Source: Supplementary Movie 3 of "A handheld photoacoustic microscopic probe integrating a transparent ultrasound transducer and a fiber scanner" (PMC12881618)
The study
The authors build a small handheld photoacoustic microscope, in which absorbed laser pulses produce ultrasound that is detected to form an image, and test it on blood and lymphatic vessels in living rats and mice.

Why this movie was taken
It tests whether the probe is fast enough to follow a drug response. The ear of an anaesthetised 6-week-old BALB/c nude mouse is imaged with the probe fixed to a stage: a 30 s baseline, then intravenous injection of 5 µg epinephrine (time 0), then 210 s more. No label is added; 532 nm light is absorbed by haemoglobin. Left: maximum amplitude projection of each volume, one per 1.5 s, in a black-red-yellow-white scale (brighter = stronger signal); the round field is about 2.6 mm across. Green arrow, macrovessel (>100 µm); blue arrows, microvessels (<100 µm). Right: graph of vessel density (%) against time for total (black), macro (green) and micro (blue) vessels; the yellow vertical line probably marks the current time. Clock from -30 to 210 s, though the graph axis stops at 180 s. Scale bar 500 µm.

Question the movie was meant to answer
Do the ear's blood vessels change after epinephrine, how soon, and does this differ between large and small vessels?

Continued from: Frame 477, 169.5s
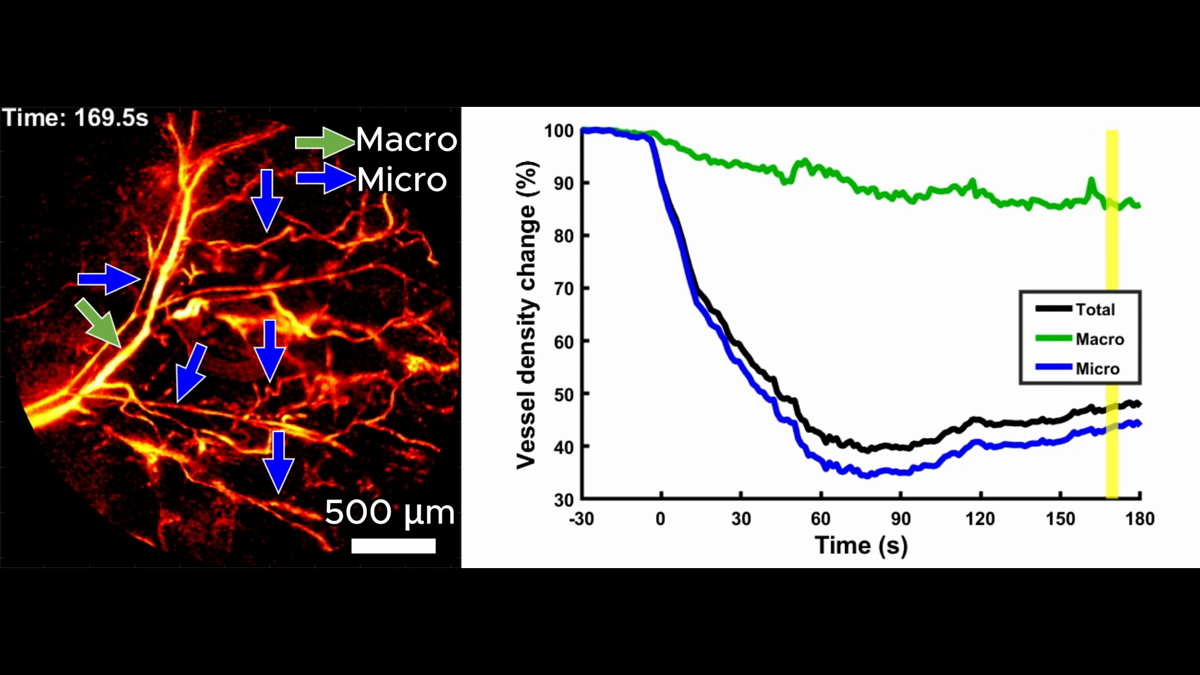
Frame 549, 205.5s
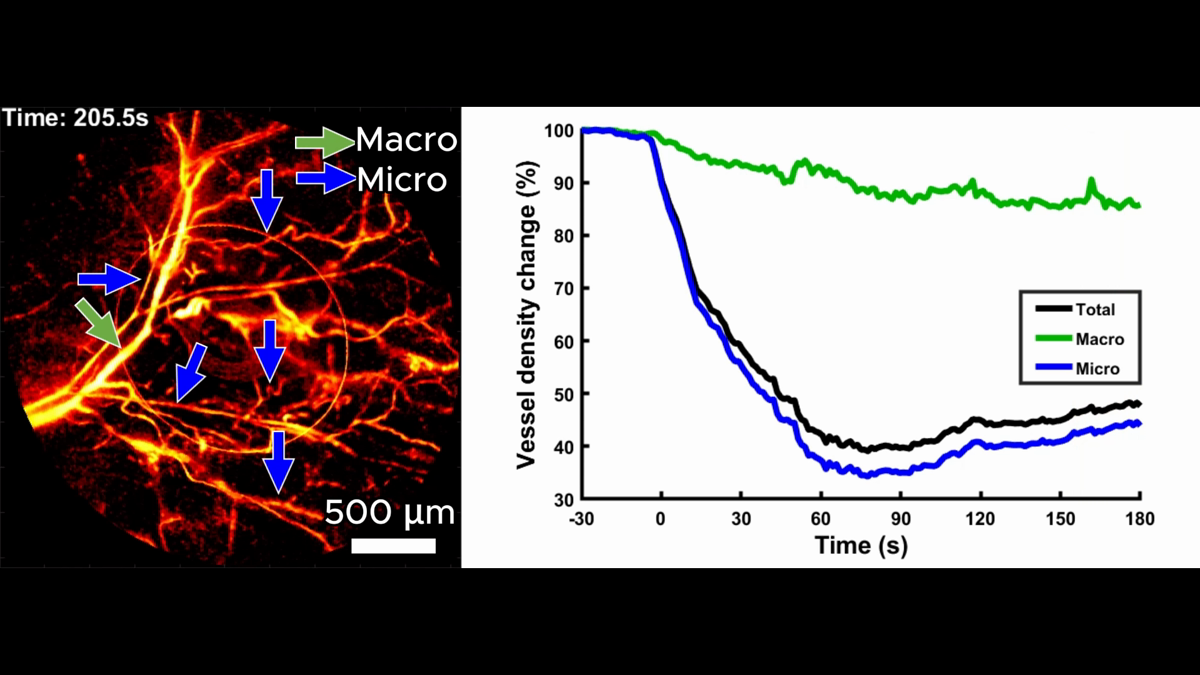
The ear's vessels are still recovering slowly, and the later gains are now mostly on the winding, probably venous side. The slender companion is almost level, having regained most of its baseline signal, and the long straight mid-ear branch and the straight branch from the vessel root gain only a few percent, to about 80%. The marked branch farthest from the trunk and several winding vessels toward the far side regain roughly 5-12% of their baseline signal. The mid-ear zigzag weakens and fluctuates, a fine cross-connection toward the far side stays at about a third to two fifths, and a thick winding vessel near the root keeps dimming, so downstream refilling remains patchy.

Blood returning through the reopened arteries is probably refilling the collecting vessels at last. The small vessels that stay empty could reflect residual tone in fine arterioles or low perfusion pressure after the drug; blood content cannot tell them apart.

The density traces end at 180 s, with micro near 44% and macro near 86%, so later recovery can be judged only from the vessels. The trunk remains filled and has nearly regained its baseline signal. The thin circle now crossing the vessels is probably a scan artefact, not a newly filled vessel: an identical one crossed the bed for a single volume at -15 s.

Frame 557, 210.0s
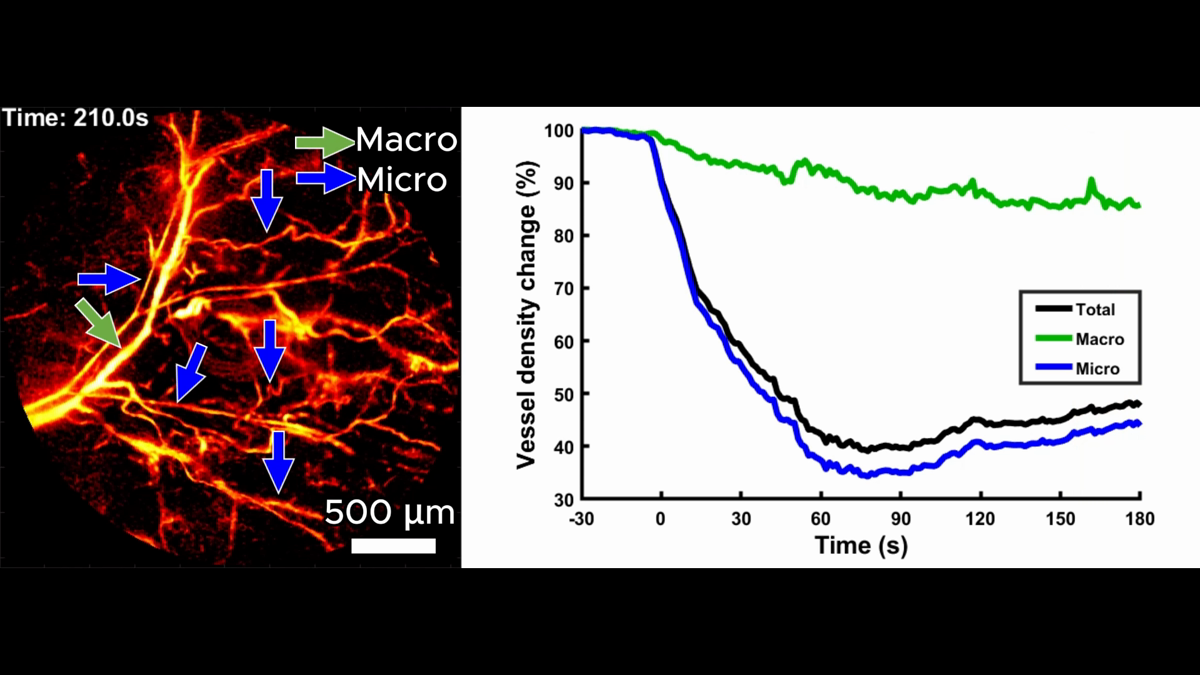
The ear's vessels do not visibly change over these last 4.5 s: the trunk stays filled, its slender companion and the straight branches keep their regained continuity, and the mid-ear loop and fine cross-connections remain sparse. This fits a slow recovery. Micro density regained only about 10 points in the 100 s after its low, so a few seconds should add less than one. The circle vanished within one 1.5 s volume while the vessels beneath it were unaltered, which supports the artefact reading.

The bed therefore ends with its probable supply vessels largely reopened, the companion near its baseline signal and the straight branches at about 80%, but with much of the finer network underfilled, so arterial muscle has probably relaxed only in part. The straight small vessels began to lose blood about 3 s before the marked injection and were below half their contrast in places by 4.5-6 s; micro density as a whole fell to roughly 35%, whereas macro lost only about 14% by 180 s, later and more gradually. Because the loss began before the mark and no vehicle was injected here, epinephrine remains the likely cause rather than a proven one, and full reversal lies beyond the recording.

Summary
The ear's vessels carry haemoglobin-rich blood, and arterial smooth muscle sets how much reaches the fine network. The bed stayed filled and steady from -30 s to about -5 s. From -3 s the slender companion beside the trunk and the other straight vessels, probably arteries, dimmed; by 4.5-6 s they were broken traces, while winding vessels were still full. Epinephrine probably contracted arterial muscle through alpha-adrenergic receptors, cutting inflow. The fine loops then faded, and winding branches from about 9 s. Micro density fell to about 67% by 13-14 s, then more slowly to a low of 34-35% near 78 s. The wide trunk, probably a vein, stayed continuous, though its signal fell by about 14% by 100-105 s.

From about 80 s the straight vessels refilled, presumably as drug clearance let their muscle relax. A few fine vessels followed from about 95 s and more after 145 s. Recovery was slow and partial: micro density reached about 44% at 180 s, and at 210 s the supply vessels were continuous again while much of the finer network remained underfilled.

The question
The vessels clearly change, and small ones respond far more than large ones. Comparing -6 s with 6 s and 61.5 s shows straight branches fading first, then the rest, beside a filled trunk; 169.5 s and 210 s show partial recovery. Micro density fell by about 65%, macro by only about 14%, later and more gradually.

Onset is answered only partly. The vessels themselves and the density traces begin to change 3-5 s before the marked injection, so the fall is real but the mark is probably late, or a handling reflex came first. Once begun, constriction of the straight vessels took under 10 s. The cause is also inferred: one animal without a vehicle injection cannot exclude handling or injection effects. Another ear, given Evans blue instead, shows no such rapid emptying around its injection, which helps but is not a matched control. Density may also understate blood loss from large, strongly absorbing vessels.

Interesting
First, the straight vessels and the trunk's companion emptied several seconds before the winding vessels and refilled before them. This could separate arteries from veins by drug response. I am confident of the order, moderately of the identities. One thick winding vessel near the root even refilled at 35-45 s while others emptied, as if blood were held in it. Two-wavelength oxygen imaging, or smooth-muscle staining of the same ear, would test it.

Second, supply vessels reopened without full refilling downstream, and micro density plateaued near 40% from about 117 to 150 s. Some fine vessels returned early and others hardly at all, so fine arterioles may keep their tone unevenly, or perfusion pressure may be low. The pattern is visible; the cause is open. Flow imaging with arterial pressure recording, and a local alpha-blocker, could separate these.

Third, macro density fell to about 86% and stayed there to 180 s, although the trunk's own signal was lowest near 100-105 s and had nearly recovered by 210 s. Branches beside the trunk passing in and out of the large size class could explain the difference, and probably the brief jump at 162 s. Reduced venous return or mild venous constriction could explain the trunk's own dip. Measuring trunk diameter and flow directly, with vehicle controls, would test this.

